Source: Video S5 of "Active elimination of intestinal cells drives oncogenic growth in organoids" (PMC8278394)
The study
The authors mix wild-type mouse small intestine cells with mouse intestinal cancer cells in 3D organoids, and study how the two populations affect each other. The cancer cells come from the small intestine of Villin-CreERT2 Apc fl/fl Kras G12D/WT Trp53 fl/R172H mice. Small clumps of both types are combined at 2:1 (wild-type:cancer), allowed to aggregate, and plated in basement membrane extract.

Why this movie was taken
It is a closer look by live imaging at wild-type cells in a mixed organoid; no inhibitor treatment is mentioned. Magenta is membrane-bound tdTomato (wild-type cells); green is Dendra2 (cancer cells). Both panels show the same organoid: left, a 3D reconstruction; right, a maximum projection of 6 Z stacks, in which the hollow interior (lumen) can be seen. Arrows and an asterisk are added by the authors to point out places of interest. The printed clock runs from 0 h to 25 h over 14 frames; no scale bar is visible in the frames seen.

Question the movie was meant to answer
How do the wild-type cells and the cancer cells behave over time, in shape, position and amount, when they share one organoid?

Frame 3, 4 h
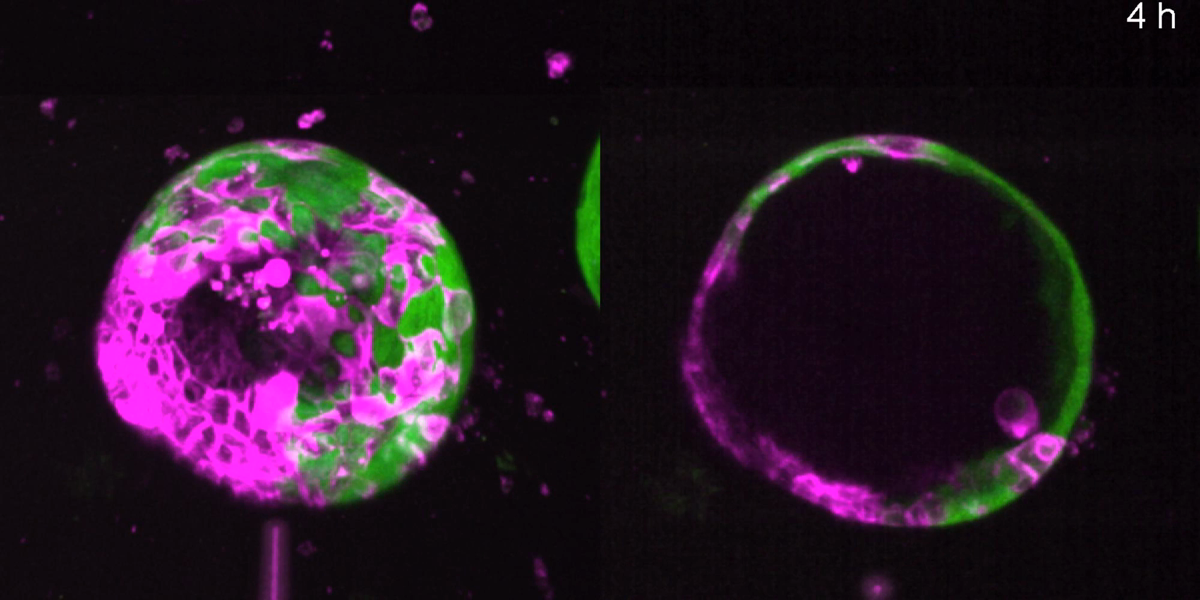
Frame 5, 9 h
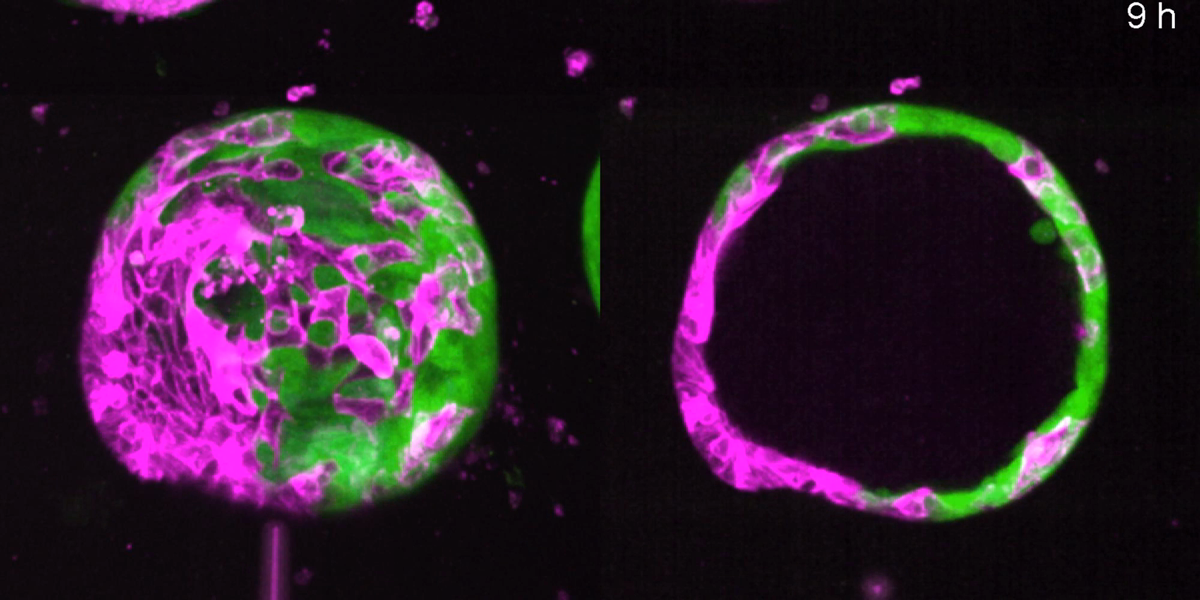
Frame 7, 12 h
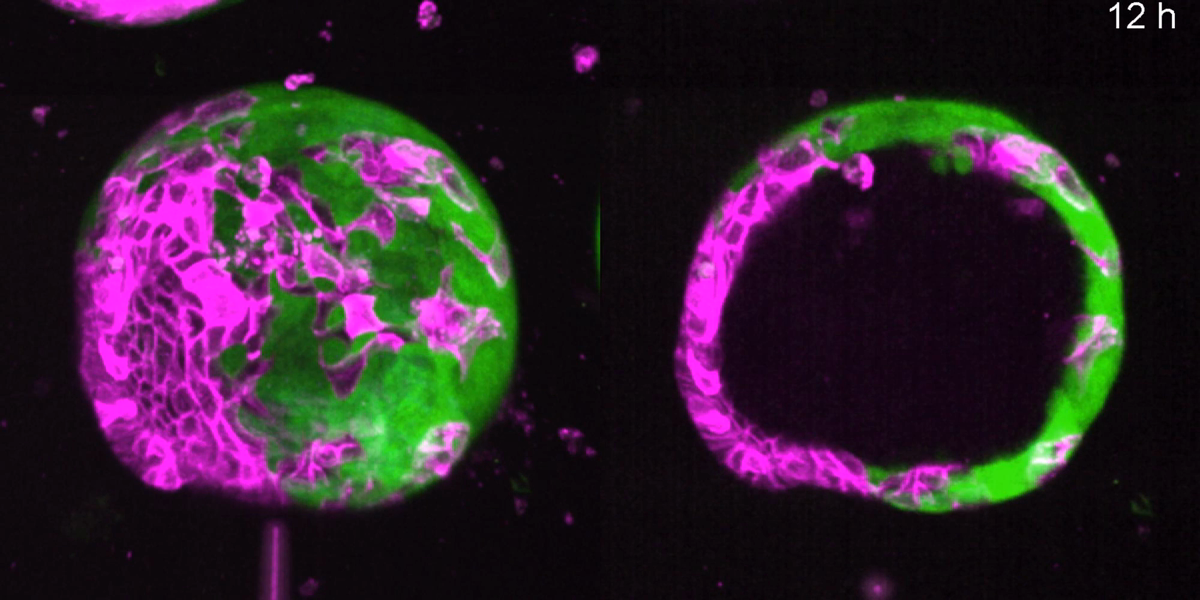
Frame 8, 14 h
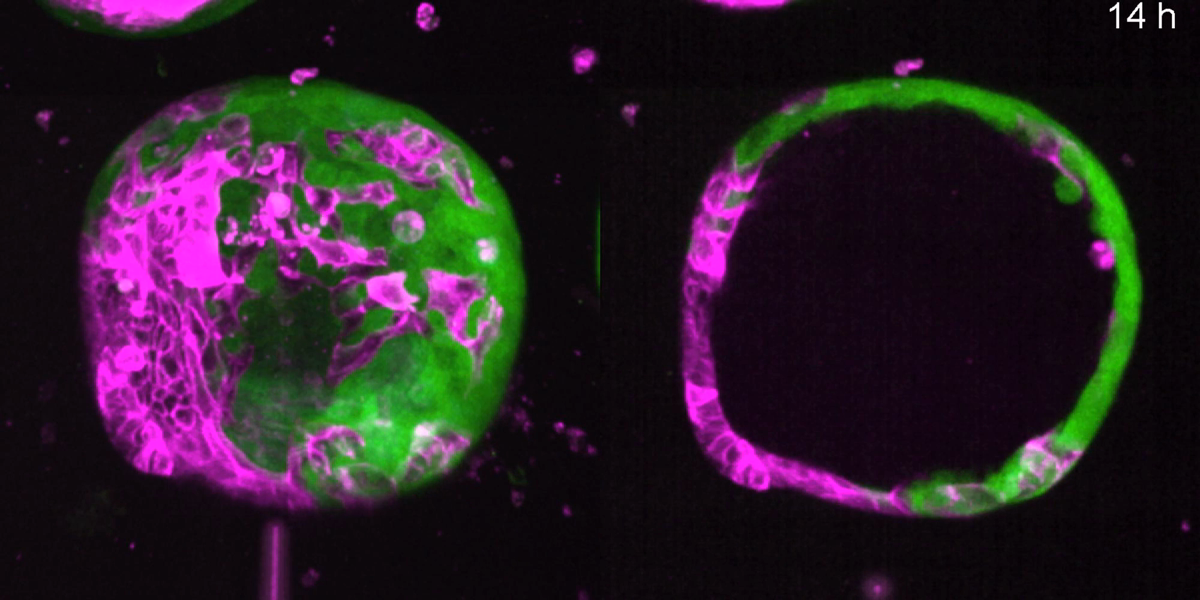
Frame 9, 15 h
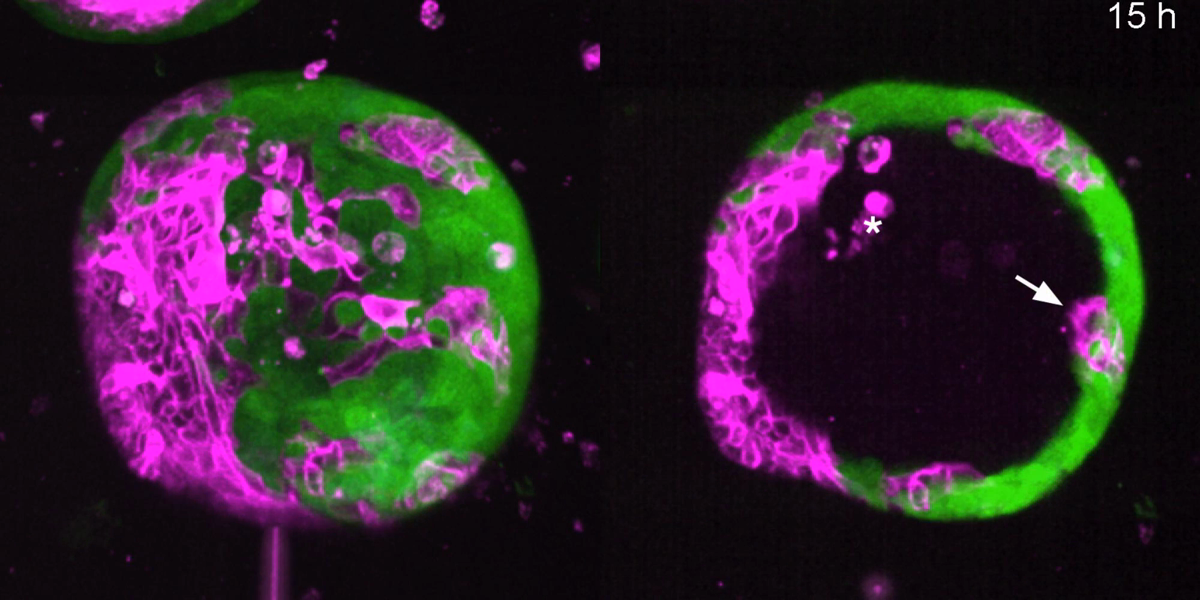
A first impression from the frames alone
Wild-type remnants show two death-like morphologies: small fragments and single large bubbles with a dense cap. Seen: many tdTomato bodies are small fragments, but others are large pale spheres with a thin membrane, several holding dense material to one side. They occur at several places and times. Established: fragmentation fits apoptosis, while ballooning fits lytic death or secondary necrosis. Inference: two routes may operate, possibly differing between isolated remnants and the large territory, or the bubbles may be a late stage of the fragment route.

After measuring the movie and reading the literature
Some shed normal cells become pale bubbles
In one organoid shared with cancer cells, shed normal gut cells leave both small fragments and pale bubbles with dense material; two of the five bubbles examined were compact before turning pale, which fits a late stage of dying better than a separate way to die, but no marker of death was tested.

No death marker was imaged, so what follows is shape and order, not mechanism.

Wild-type (WT) cells sharing an organoid with cancer cells are shed into the lumen. The first reader saw two kinds of remains, small fragments and pale spheres with dense material, and asked whether they are two routes of death. Both forms are there. I examined five bubbles: a 4-6 h sphere with a crescent and vacuole, a free 14-15 h sphere, a small 22 h sphere, a ball beside the asterisk, and the arrowed remnant.

The arrowed remnant is an irregular island with several membrane outlines at 15-17 h, two dense bodies by 20 h, and a smooth pale bubble with a clump at the wall by 24-25 h. Its fitted radius rises from 26.5 to 33.2 px over 20-25 h, and its interior signal falls from 145-155 to 62, far more than the neighbouring wall. Against a simple swelling story, its total area first shrank and ended only about 7% above the 15 h value, and most dimming occurs in one 22-24 h step. At about 40 um across, from an apparently multicellular island, it may not be one cell.

The asterisk ball was also compact before pale, judged by eye. So 2 of 5 bubbles show that order; the other three have no recorded compact stage, and the place of the 4 h sphere is already pale at 2 h. No conversion between fragment and balloon was seen. This leans towards a late stage for some bubbles, and leaves the two-route idea open.

Similar capped spheres occur in the lumen in Video S6 and less certainly in S3. In the caspase-inhibitor Video S7 they occur only in debris outside the organoid. There, measured size did not rise steadily, drug timing is unknown, and the debris was already dying at 0 h. None was seen in sampled S1 frames, a weak negative.

The paper reports extrusion, caspase-3 in extruding cells, and Z-VAD rescue; Fig 2D shows the bubble without comment. Supplementary figure images were not viewed. The nearest opened work, PMC5216131, describes ballooning late in apoptosis versus disassembly into small bodies, in macrophages and 293T cells. What is left as new is only seeing both forms among WT remains in a mixed intestinal organoid.

Verdict: observation confirmed; late post-apoptotic swelling is the leading but untested reading (about 50%). Low interest.

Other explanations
(a) Separate primary lytic route beside apoptosis (about 17%). For: 3 of 5 bubbles without a seen compact stage; no fragment-balloon conversion; shells under Z-VAD. Against: 2 of 2 bubbles followed from earlier were compact first; Z-VAD rescue of WT cells. Untested: any lytic marker.
(b) Inflated multicellular remnant, cyst or fluid blister, not a single dead cell (about 25%). For: the arrowed bubble arises from an island with several outlines and reaches about 40 um; S7 shells hold several dense balls. Against: no cell-lined wall seen; the 14-15 h sphere is about 19 um. Could coexist with the best explanation.
(c) Projection, slab, fading or display effect (about 8%). For: slab and sheet brightness change between frames; the key dimming is a single step. Against: sharp circular edge also in the left 3D panel; wall dims far less; recurrence in S6.
(d) Location decides the form: not supported, the asterisk-side ball also turns pale with inclusions; n is too small to test.

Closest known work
Nearest opened: PMC5216131 (passages): apoptotic cells with DFNA5/gasdermin E bleb and then balloon in secondary necrosis; cells lacking it break into small apoptotic bodies. Same: the two forms, and ballooning as a late stage. Differs: macrophages and 293T cells with drug or virus triggers and LDH release measured. Left as new: only the sight of both forms among WT remains in a mixed intestinal organoid; mechanism untested.
PMC8278394 (opened): same movie; extrusion and caspase-3 reported, bubble shown in Fig 2D but not discussed.
Abstracts only, not opened: PMC6288192 (disputes that gasdermin E limits disassembly in Jurkat and THP-1 cells), PMC12401683 (apoptotic bodies versus NINJ1 lysis), PMC9079111 (extruded dead cells in organoid lumens).

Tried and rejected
Automatic segmentation of luminal bodies failed because they merge with the wall, so no proportions of the two forms. The first green-sphere fade measurement was unreliable (likely picking up arrow pixels) and was replaced by green minus magenta. Automated S7 shell size did not grow steadily (33.0, 34.0, 33.3, 37.7, 37.7, 34.6, 24.4, 37.6, 37.9, 37.1, 22.7 um); neighbours merged and split in the mask, so S7 growth is a visual impression, not a measured result. Literature searches for competition or organoid-lumen ballooning found no matching report among listed titles. One paper (PMC6288192) could not be opened because calls ran out.

